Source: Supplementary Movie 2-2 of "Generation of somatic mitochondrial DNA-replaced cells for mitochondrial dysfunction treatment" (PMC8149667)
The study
The authors try to replace the mitochondrial DNA (mtDNA) of cultured cells by lowering the cells' own mtDNA and then incubating them with mitochondria isolated from other cells.

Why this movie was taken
It belongs to a set of four testing whether complete loss of mtDNA affects uptake of added mitochondria. C2C12 cells (a mouse myoblast line) overexpress PARKIN, a key mitophagy protein; antimycin A plus oligomycin (A/O) is used to make them lose all mtDNA (ρ0 cells). The set compares A/O or no A/O, with or without added mitochondria. This one should be the no-A/O control with added mitochondria. Red: DsRed2-marked isolated donor mitochondria, overlaid on a transmitted-light (phase) image of the cells. Single panel, one frame every 30 min, printed clock 0 to 38 h. Scale bar 250 µm.

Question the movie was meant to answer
What happens to the added red mitochondria and to the cells over time in this condition, and do the cells take the mitochondria up?

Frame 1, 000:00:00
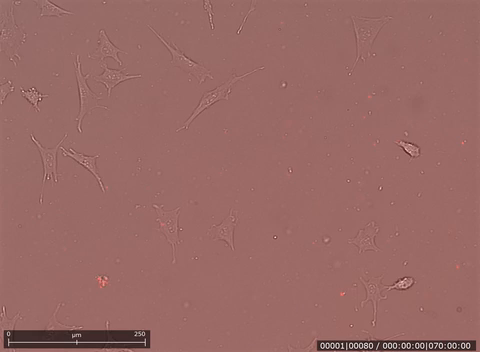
These are mouse C2C12 myoblasts, adherent muscle precursors that crawl, divide and, when crowded and starved of growth factors, can fuse into myotubes. They are engineered to overexpress PARKIN, a ubiquitin ligase that PINK1 recruits to depolarised mitochondria to mark them for autophagy. Without antimycin and oligomycin, which this movie probably lacks, PARKIN should stay largely idle and the cells should keep their own mtDNA and respiration. The experiment asks whether such mtDNA-replete cells still take up isolated donor mitochondria, probably by macropinocytosis or a related endocytic route, as proposed in other cell types.

At the start the myoblasts are sparse, well spread and mostly single, with spindle or multipolar bodies, long processes and visible nucleoli, as expected of attached, viable cells with room to migrate and proliferate. A few are compact and refractile, which could mean retraction, incomplete spreading or stress. DsRed2-marked donor mitochondria lie mostly on the bare substrate as scattered specks and one large clump, so many have aggregated and few have met a cell. One speck overlaps a spread myoblast beside its nucleus and others touch process tips, but a transmitted-light overlay cannot separate surface attachment from internalisation. DsRed2 also reports the marker protein, not membrane potential or donor mtDNA.

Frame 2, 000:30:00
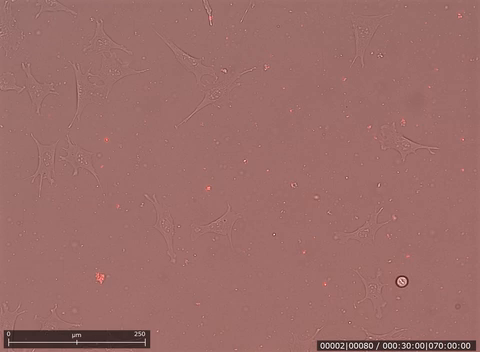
Donor mitochondria are probably still sedimenting from the medium: many more DsRed2 specks now lie on the bare substrate between the myoblasts, while the large clump stays almost where it was. A focus change could add to the increase. Uptake is still not evident. The speck that overlapped a myoblast beside its nucleus is no longer visible there, so that contact was probably loose or simply out-of-plane overlap, while another speck now lies over a process at the upper edge.

The myoblasts are active. Two of the compact cells, at the far left and to the right, have spread into flat cells with several protrusions, which favours incomplete spreading or temporary retraction over the stress I suggested earlier. The refractile cell at lower right has instead rounded into a sphere with a diagonal band across it, probably a metaphase plate, so it appears to be in mitosis. Elsewhere, neighbours extend broad lamellae, probably actin-driven, and some now touch.

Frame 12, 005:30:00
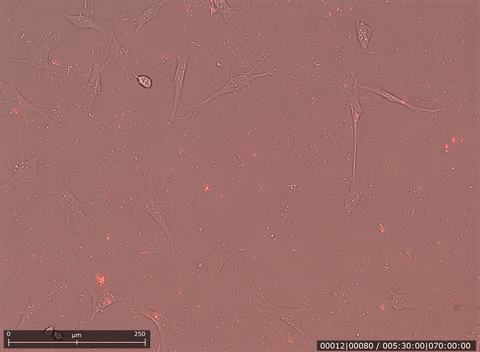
The myoblasts are now collecting donor mitochondria as they crawl and divide. The multipolar myoblast at right rounded up by 1:30, split into two by 2:00, and its daughters respread and separated by 3:00. From then on each daughter carries a DsRed2 spot that stays with its cell body as it elongates and moves, which points to firm surface binding or internalisation rather than chance overlap. One daughter now extends a process of over 100 µm toward another myoblast. At lower left, a myoblast has reached the stationary clump and bears DsRed2 over its body, as does its neighbour. Endocytosis is plausible, but surface attachment remains possible.

Specks on the bare substrate rose about fourfold and levelled off near 5:00, consistent with sedimentation running to completion. Many show no clear DsRed2, but a matching culture without added mitochondria has far fewer, so most probably came with the donor preparation. The earlier metaphase-like sphere divided by 1:00 and its daughters have flattened. Another cell, at upper left, is now rounded, perhaps entering mitosis. At upper right, by contrast, a spread cell has shrunk into a compact granular body without dividing, possibly stressed. Otherwise the population looks viable and cycling, as expected without A/O.

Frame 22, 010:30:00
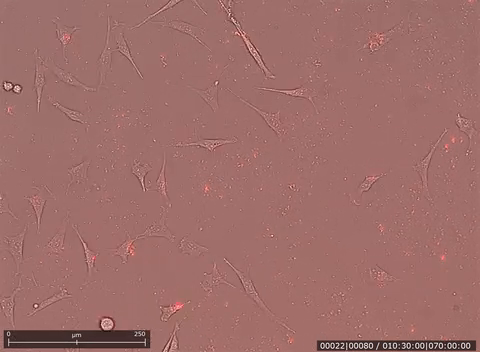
The myoblasts are going through a wave of division, and cells that touch donor mitochondria are carrying them away. The two spindle cells near the upper centre retracted by 6:30 and were rounded doublets by 7:00; other doublets appeared at left and right and respread within 30-60 minutes. Visible cells rise from about 24 to nearly 40, mostly through division, probably with some immigration. This fits a cycling population with little toxicity from added mitochondria.

The myoblast beside the large clump divided against it by 6:30. A daughter then covered it, and by 8:00 the DsRed2 had left its original site and moved with cells, ending about 150 µm away. Crawling traction therefore pulled the aggregate off the substrate. Its bright, compact signal at a cell edge suggests adhesion or partial engulfment, while smaller perinuclear clusters in several other cells favour endocytosis without proving it. Uptake looks uneven, and aggregates no cell has cleared stay put.

At upper right, the compact granular cell rounded up by 8:00 and was a small refractile ring by 8:30, probably dead. A DsRed2-loaded myoblast reached it by 9:00 and now overlies it. C2C12 myoblasts can phagocytose apoptotic cells [PMC12897927], so this neighbour may be engulfing both kinds of particle.

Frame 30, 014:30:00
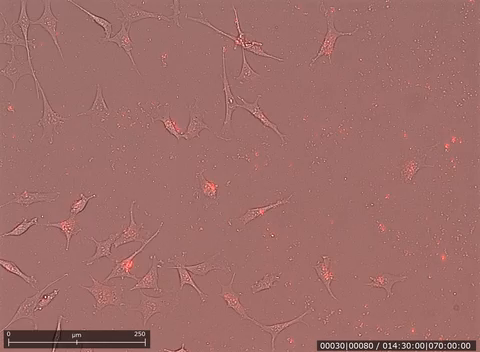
The myoblasts are drawing donor mitochondria in toward their cell bodies and passing them on when they divide. The cell carrying the large clump held it at its leading side at 10:30. By 12:00 the clump lay over the cell body, and it stayed there, compact, as the cell crawled about 100 µm up into a group of neighbours. This strengthens the case for engulfment, with probable dynein-driven transport of vesicles toward the nucleus, although rearward flow of surface-bound material could look similar.

A DsRed2-bearing cell at lower right rounded and split by 13:00, and both respread daughters now carry DsRed2, so division can share the load. Near the centre, a process touched a stationary aggregate at 12:30. The aggregate's signal shrank and was gone by 14:00, while DsRed2 over the same cell's body rose by more than half, so this process probably reeled the aggregate in before the cell moved away. More cells now show granular signal, although the latest frame's jump is partly an image refresh. Untouched aggregates at far right remain, consistent with contact-limited uptake.

At upper right, the loaded myoblast that met the refractile remnant dragged it about 80 µm by 12:30. At the top, a long cell retracted by 11:00 and blebbed by 11:30; a flat cell respread there, but a refractile, DsRed2-bearing tangle remains, probably cell remains.

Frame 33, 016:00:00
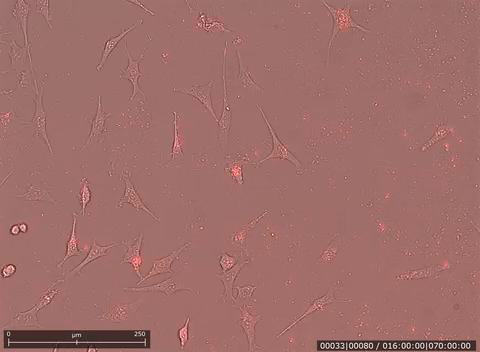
The myoblasts keep dividing and gathering donor mitochondria on contact. At the far left, one rounded by 15:30 and split into a doublet by 16:00, while another spindle cell below it has rounded, probably for mitosis. Carrying or touching donor material is therefore not stopping the cycle.

At lower right, a myoblast elongated until its tip met a stationary aggregate by 15:30; by 16:00 the aggregate had shifted about 15 µm and remained at that tip. The cell has therefore probably gripped and begun to drag it, an early step in collection. Another cell at right has stretched onto the aggregate group beside it.

The clump at lower left is still compact but now sits at its carrier's lower end, so the earlier inward movement was not lasting perinuclear retention, and engulfment remains unproven. A DsRed2 spot beside a nearby loaded cell was not shed by it: the spot has drifted in from the far left since 15:00, about 140 µm in an hour with no visible carrier. Some donor material is therefore still loose in the medium. Elsewhere, granular signal travels with the crawling cells.

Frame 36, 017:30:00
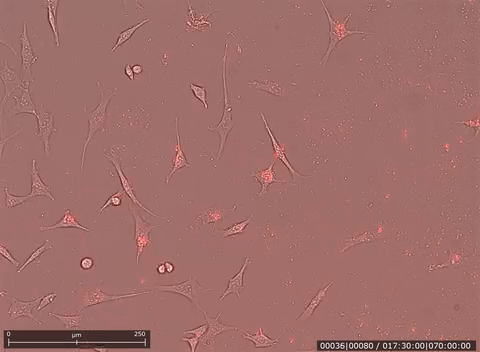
The myoblasts keep dividing while their contacts with donor mitochondria give mixed outcomes. Near the upper left, one retracted by 16:30, rounded by 17:00 and was a doublet by 17:30; a spread cell below the clump carrier became a doublet within 30 minutes. Two DsRed2-bearing cells also rounded and divided, so carrying donor material does not block mitosis.

At lower right, the myoblast gripping an aggregate moved up to it, and the DsRed2 now lies over its body while the original site has emptied, supporting collection. Another has just reached an aggregate with its tip. The cell at right crawled across its aggregate group and took part of it: one of the two brightest aggregates vanished from the substrate as its body passed over, while the other, which it only skirted, stayed. Collection therefore seems to need the cell to cover or firmly grip the material.

The clump lies back over its carrier's lower body, still without proof of engulfment. The loose spot has drifted a further 110 µm or so past several cells without being caught, so uptake of suspended material looks inefficient beside collection from the substrate.

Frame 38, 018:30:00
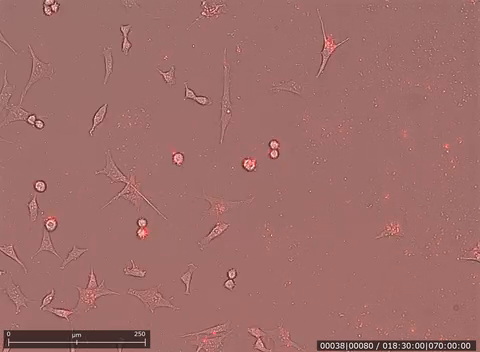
The myoblasts pass through another burst of division, and several of the cells carrying the most donor mitochondria divide with it. The clump carrier retracted by 18:00 and was a doublet by 18:30, with nearly all its DsRed2 on one daughter. Cytokinesis cannot split one compact aggregate, so the sister gets little. This qualifies my earlier point: division can share dispersed granules but may leave a large aggregate with one daughter, making dose per cell uneven.

Near the centre, two adjacent loaded cells rounded by 18:00; one is now a doublet with only faint DsRed2, the other a sphere with patches at its margin. Another loaded sphere at left has its signal as a cap on one side. Such edge patches fit surface-bound material or vesicles displaced by the spindle, so uptake stays unresolved.

Doublets elsewhere respread within 30-60 minutes, some still joined. At right, the cell that had reached an aggregate by its tip now has granular DsRed2 over its body, supporting collection.

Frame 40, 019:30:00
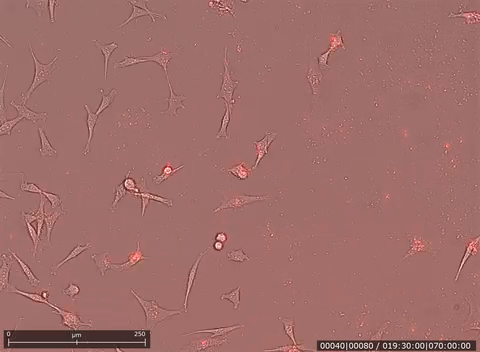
The myoblasts finish the division burst, and how donor mitochondria are inherited depends on how they were packed. The loaded multipolar cell at upper right was a doublet by 19:00 and is now respreading with nearly all its DsRed2 on one daughter, as in the clump carrier. By contrast, a loaded cell near the centre rounded by 19:00 and is now a doublet with signal on both halves. The capped sphere at left also split, leaving only faint DsRed2 among its respread progeny.

The clump stayed with one daughter as she respread and crawled away, so the attachment survives rounding and cytokinesis. At right, granular DsRed2 moved about 50 µm with its cell while free aggregates stayed put, supporting firm binding or uptake without distinguishing them.

One small cell at lower left blebbed by 19:00, and a compact body remains there; this could be an isolated death or a blebbing division. Widespread respreading argues against general toxicity.

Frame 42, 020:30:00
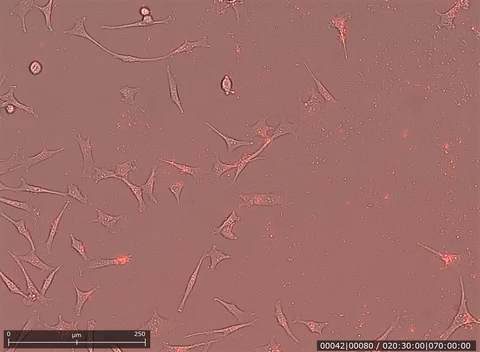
The myoblasts turn quickly from division back to crawling, and their donor cargo comes through both. The central doublet with DsRed2 on both halves had one daughter flattening by 20:00; both are now spread side by side with modest signal. To its upper left, the loaded sphere re-flattened by 20:00 and a pair now occupies the spot, the elongated cell holding more DsRed2 than its small neighbour, so dose per cell stays uneven. Other myoblasts are entering mitosis: at upper left a spread cell rounded within 30 minutes and shows a probable metaphase plate, and at the top a sphere has become a doublet.

The clump carrier has moved about 25 µm, with its clump now at the trailing end. That fits cargo dragged by surface adhesion, though rear-positioned vesicles would look similar. At right, a loaded myoblast crawled about 60 µm, its DsRed2 gathered around the body while nearby free aggregates stayed put, again favouring firm binding or uptake.

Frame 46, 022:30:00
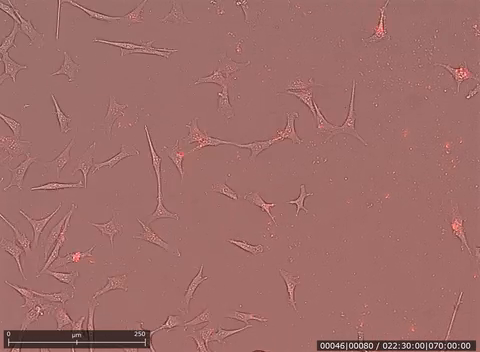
The myoblasts complete another quick round of mitosis, and even dispersed donor mitochondria are not always shared equally. The broad, granular cell near the centre was still flat at 21:00, a doublet by 21:30 and spread again by 22:30, with one daughter carrying most of the visible DsRed2. Both mitotic cells I noted at the top and upper left also divided and respread, as did several along the lower edge, so cycling continues.

The clump carrier contracted around its clump at 21:30, then sent a process out beyond it, and the clump moved about 85 µm with the cell. The clump now lies over the cell body, which weakens my trailing-drag reading without proving engulfment. At upper right, a loaded cell migrated about 100 µm as its DsRed2 gathered over the body, consistent with perinuclear vesicle transport. Near the centre, two loaded cells were briefly joined by a thin DsRed2-bearing strand at 22:00, probably a retraction fibre; this does not show transfer between them.

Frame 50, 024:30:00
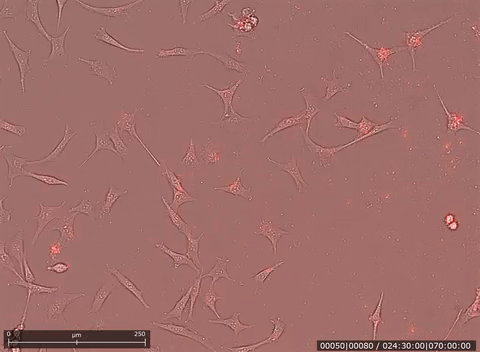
Most myoblasts keep dividing and migrating, with donor mitochondria gathered around their cell bodies. At far right, a heavily loaded cell elongated by 23:30, rounded by 24:00 and is now a doublet with DsRed2 on both halves, so a large load neither blocks mitosis nor always goes to one daughter. At upper right, three loaded cells crawl about 50-100 µm with signal concentrated near the nucleus and sparse along their processes. That pattern fits endosomes or lysosomes moved inward along microtubules, although surface material swept rearward remains possible.

Near the centre right, a blebbed, refractile cell at 23:30 gave way to flat cells by 24:00, so blebbing here was reversible and probably mitotic. At the top, by contrast, a DsRed2-bearing cluster of refractile bodies comes back into view from 23:00. It is probably the tangle left where a cell blebbed at 11:30, which moved out past the top edge after 18:00. It looks like cell remains that living neighbours drag about; one case cannot implicate the mitochondria.

The large clump moved about 40 µm and now lies at a cell margin above a contracted spindle cell; its carrier is unclear, which again leaves engulfment unproven.

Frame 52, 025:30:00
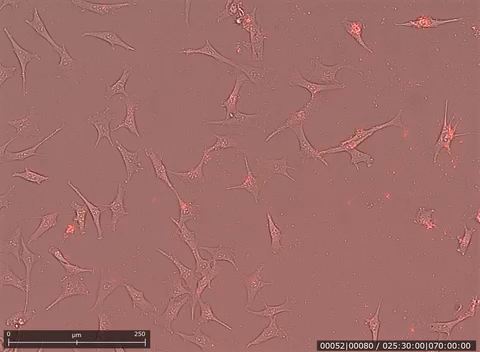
The myoblasts are still dividing, gripping donor mitochondria and picking up more. The heavily loaded doublet at far right had flattened into a still-joined pair by 25:00 and separated about 80 µm by 25:30, with DsRed2 on both daughters. At right, the multipolar loaded cell shifted onto the free aggregates beside it. DsRed2 now runs down its lower process and fewer aggregates remain on the substrate there, so it has probably collected some, though surface binding could look the same.

At lower left, the contracted spindle cell was in fact entering mitosis: it was a doublet by 25:00, and both daughters respread with little DsRed2. The clump instead moved about 40 µm with the granular cell above it, its more likely carrier. For much of this time it hung from that cell by a thin process rather than lying over the body, which favours surface grip at this stage.

At the top, a flat DsRed2-bearing cell now extends from the refractile cluster. A living cell is therefore probably attached to the remains and moving them, although blebbing followed by respreading of one cell is possible.

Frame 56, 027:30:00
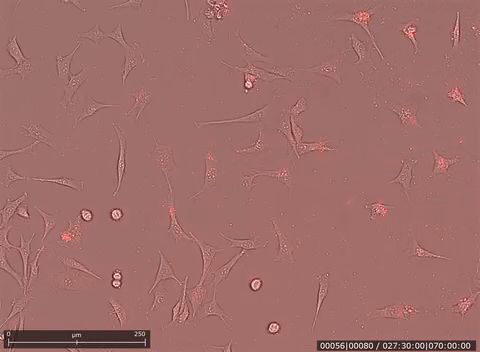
The myoblasts start another burst of division, and daughters resume collecting donor mitochondria almost at once. At right, the loaded multipolar cell rounded by 26:00, was a doublet by 26:30 and by 27:00 its daughters were pulling apart on a thin bridge. Rounding showed that the parent had truly collected: the brightest aggregate it had covered, fixed on the substrate until 24:30, was gone, and only fainter ones remained. The upper daughter then held most of the DsRed2. By 27:30 the lower had crawled onto the faint aggregates beside her and was bright over her body, so contact after division can probably rebuild a small inherited share.

Nearby, another cell broke from its neighbour and moved over a stationary aggregate, which left its site by 27:00 as a DsRed2 spot appeared in that cell. The loaded spindle at upper right also divided, giving daughters with unequal signal. Several spheres and a doublet at left and below are now mitotic.

The clump overlies a flat cell, with internalisation still unproven. At the top, the refractile cluster keeps most of its DsRed2 while the flat cell beside it has pulled away with little label, supporting cell remains with a living neighbour.

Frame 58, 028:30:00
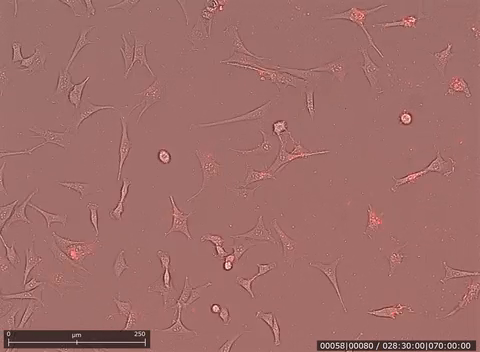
The myoblasts reach the peak of this division burst: about eight doublets are present at 28:00, and most have flattened into elongated, often paired daughters by 28:30. Such near-synchrony may reflect related cells returning to mitosis together. Most of these dividers carry little DsRed2, so proliferation is probably adding poorly loaded cells and lowering the average donor dose.

At right, a heavily loaded myoblast, probably the daughter I described lying on free aggregates, elongated and slid past an almost unlabelled neighbour, moving about 65 µm. Most of her DsRed2 went with her, which favours true collection, and the neighbour gained little visible signal despite close contact. Above them, another loaded cell has rounded for probable mitosis, its DsRed2 now faint, perhaps because rounding shifted it out of focus.

At lower left, the clump moved about 30 µm, but a newly respread daughter may overlap its carrier, so ownership and internalisation remain unresolved.

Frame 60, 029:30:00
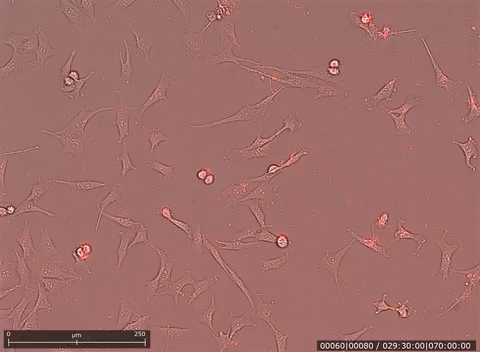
The myoblasts carry the division wave on past its peak at 28:00, and it now includes several heavily loaded cells. The clump carrier was flat at 29:00 and is a doublet 30 minutes later with bright DsRed2 around it. This identifies the dividing cell as the likely carrier, though signal at the doublet's margin still fits either surface attachment or displaced vesicles.

At lower right, a loaded myoblast was a doublet by 29:00. Its daughters now respread on a DsRed2-bearing bridge, both carrying signal. The mitotic sphere at right also divided by 29:00, and both flat daughters show modest DsRed2, so its cargo survived rounding. At upper right, another loaded cell has rounded, its signal concentrated around the sphere.

The loaded cell that slid past an unlabelled neighbour has travelled about 90 µm and become compact, perhaps before mitosis. Her neighbour moved off with little DsRed2, which argues against substantial contact-mediated transfer between them.

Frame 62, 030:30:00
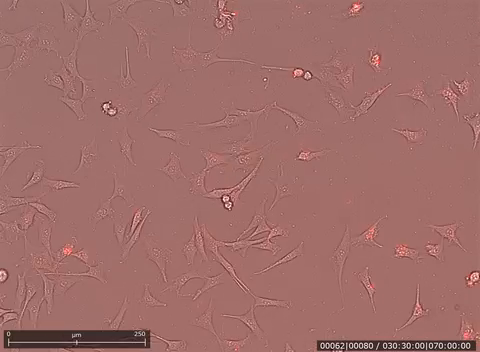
The myoblasts carry the division wave on, and loaded cells come out of it still holding donor mitochondria. At lower right, the bridged daughters had parted by 30:00 and are now about 100 µm apart, each with DsRed2, so this family shared its load. Near the upper centre, a loaded spindle cell became a doublet within 30 minutes, with most DsRed2 on one half, repeating the unequal pattern. The central loaded doublet also flattened by 30:00, and another loaded cell has rounded at far right, probably for mitosis.

At lower left, the clump stayed beside a still-round daughter at 30:00 and now lies compact among flat cells, so it survived another division without visible dispersal or proof of engulfment.

I suggested that the compact loaded cell at right was nearing mitosis; instead it re-flattened against its loaded neighbour by 30:00. The pair then separated with DsRed2 on both, while a small free aggregate nearby stayed put, again favouring firm cell association over loose contact.

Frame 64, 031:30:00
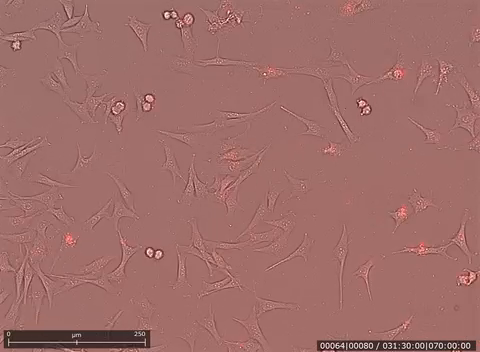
The myoblasts continue their division wave, and their hold on donor mitochondria differs from cell to cell. In the upper-centre doublet, the half with most of the DsRed2 had flattened by 31:00 and kept it, so the unequal inheritance persists after respreading. The loaded sphere at far right was a doublet by 31:00 and is flattening with DsRed2 still attached. A poorly labelled neighbour at upper right drew in its processes by 31:00 and is now a doublet; others have appeared at left and along the top, so cycling stays vigorous.

One lower-right daughter from the bridged pair had a bright DsRed2 spot at her edge through 31:00; now only a faint diffuse signal remains over her body. The spot may have dispersed, left focus or detached, and one frame cannot decide between these. Nearby, a loaded cell crawled about 70 µm with its signal gathered over the body, while a free aggregate stayed put, again showing firm retention. The large clump remains compact and unresolved.

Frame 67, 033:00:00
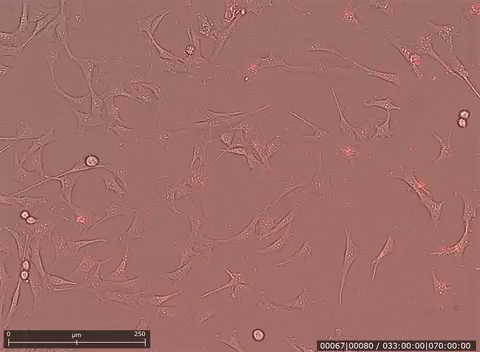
The myoblasts keep cycling, and one now redistributes its donor mitochondria within itself. At lower right, a loaded cell held most of its DsRed2 in one spot over the body; from 32:00 to 33:00, as it moved about 60 µm and stretched, the signal became granules strung from the body to its rear tip. Such spreading fits vesicles moving apart along microtubules, but a surface aggregate smeared backward as the cell advanced could look the same. Beside it, the daughter whose edge spot faded at 31:30 shows DsRed2 near her nucleus from 32:30, bright again by 33:00. Her cargo was therefore not lost, and the bridged pair did share its load.

To its upper left, a loaded cell and its poorly labelled neighbour pressed together from 32:00, yet the DsRed2 stayed over the loaded one, so contact again shows no obvious transfer.

Near the top, one myoblast was round at 32:00, a separating pair at 32:30 and flat daughters by 33:00. Three other spheres became doublets within the last 30 minutes, so proliferation remains brisk. At lower left the clump moved about 45 µm, mostly in the last 30 minutes, and is still compact though dimmer. Internalisation remains unproven.

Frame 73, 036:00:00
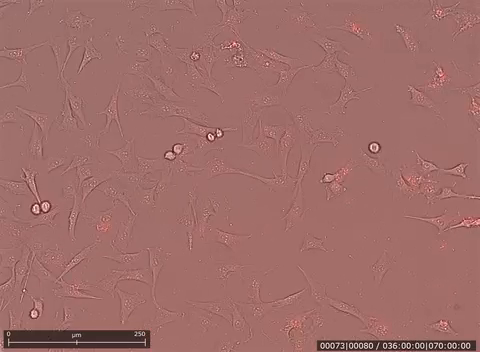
The myoblasts keep dividing, and dispersed donor mitochondria again reach both halves of a division. The heavily loaded cell at far right, probably the one that strung out its granules, was a sphere by 35:00 and a doublet by 35:30 with DsRed2 on both halves. By 36:00 bright, elongated material marks respreading there, though how much each daughter kept is unclear.

Near the centre right, an almost unlabelled cell divided against a loaded one at 35:30; its progeny gained little DsRed2, so close contact again shows no obvious transfer. Beside them, several cells have converged beneath a granular patch, whose ownership can no longer be assigned.

At lower left, the clump moved about 45 µm with one cell, and since 33:30 has sat close beside that cell's nucleus, the best support yet for a juxtanuclear vesicle. It now looks looser, and its peak signal is less than half that at 31:30, far more than a free aggregate fades. That is consistent with breakup inside vesicles, although defocus or surface fragmentation could mimic it.

Near the top, one granular sphere has stayed round for over three hours without dividing, and a blebbed body sits by the refractile cluster. Local deaths are likely amid otherwise vigorous cycling.

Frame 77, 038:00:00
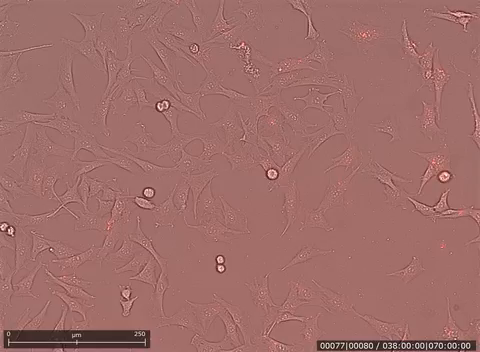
The myoblasts are still dividing after 38 hours, with a new rise in mitotic figures, and donor mitochondria stay with particular cells in crowded groups. At right, a metaphase-like sphere had become flat daughters by 36:30; another sphere nearby divided and respread between 37:00 and 38:00, with little DsRed2. Beside them, the granular patch I could not assign drew together as one cell contracted at 37:30, then spread again with it, while a poorly labelled neighbour rounded next to it, probably for mitosis. The patch therefore probably belongs mainly to that one cell, attached or internalised.

At upper right, a compact loaded mass gave way to elongated cells carrying granules, and a free aggregate below stayed put. The lower-left clump is now strung out along a cell, away from the nucleus, supporting the loosening I noted, though surface spreading could look similar.

Near the top, one granular sphere remains undivided and the refractile bodies form a chain, so local death remains likely. Overall, uptake is probable but uneven; DsRed2 cannot show whether donor mtDNA persists.

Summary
C2C12 myoblasts crawl, adhere to donor mitochondria on the substrate, gather them and divide, so migration sets who collects and mitosis sets who inherits. At 0 h about 20 sparse cells had little DsRed2, most of it in free specks and one large clump. Specks settled until about 5:00. By 5:30 some cells carried spots, and by 8:00 crawling cells had pulled the clump off its site. From 14:30 to 24:30 many loaded cells carried granules around their bodies, while untouched aggregates stayed put. Loaded cells kept dividing: by 19:30 some daughters shared the cargo and others took nearly all of it. Divisions came in waves near 7:00-8:00, 18:30 and 28:00-31:30, with a new rise by 38:00. By then the population had grown several-fold, most cells showed faint DsRed2, a few stayed bright, and the old clump was strung along a cell. A few cells probably died (one at upper right by 8:30, others near the top), but vigorous cycling argues against general toxicity.

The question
The movie answers this partly. It clearly shows that cells acquire donor mitochondria and remain motile and proliferative. Aggregates vanish from the substrate as a cell covers them, the DsRed2 travels with the cell and survives mitosis, and uncovered aggregates stay for hours. Sister cultures without mitochondria show no such signal, so it is not autofluorescence. Internalisation is probable but unproven, since a transmitted-light overlay cannot separate engulfed from surface-bound material. In human mesenchymal cells, donor mitochondria were engulfed within 1-2 h and gathered near the nucleus, and a macropinocytosis inhibitor reduced this [PMC4190914]. DsRed2 also cannot show function, fusion with the host network or mtDNA delivery. The condition now looks secure by comparison: the other movie with mitochondria holds far sparser, spindly cells that rarely divide, as expected after A/O, and much of their DsRed2 sits in clumps at process tips. Those cells still collect material, so this pair alone does not measure how far mtDNA loss reduces internalisation.

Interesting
First, inheritance was often lopsided: one daughter kept nearly all the DsRed2 at 18:30, 19:30 and 30:30, while other pairs shared it. Packing may decide this, although dispersed cargo also split unevenly at 22:30. I am confident of the asymmetry, less so of the cause. Lineage tracking with confocal quantification of granules would test it.

Second, crawling cells seem to sweep the substrate clean. Speck density between cells fell about threefold from 5:30 to 29:30, but in the sparse A/O culture it stayed near its maximum, which argues against detachment or fading alone. A loaded myoblast also carried off a dead cell's remnant, and C2C12 cells can phagocytose apoptotic cells [PMC12897927], so a general particle-clearing behaviour is possible. Inert fluorescent beads would test whether it is specific to mitochondria.

Third, DsRed2 associated with cells roughly halved over the whole field from about 25:00 to 38:00. Dilution by division lowers the dose per cell but not the total. Bleaching looks too small: free aggregates lost about a fifth in ten hours, and signal in the A/O culture barely fell. Lysosomal breakdown, thinning below detection or loss out of the field could explain the rest; in the mesenchymal cells, DsRed2-positive cells also disappeared within a week [PMC4190914]. My confidence is moderate. Lysosomal inhibitors and LAMP1 co-imaging would distinguish these.

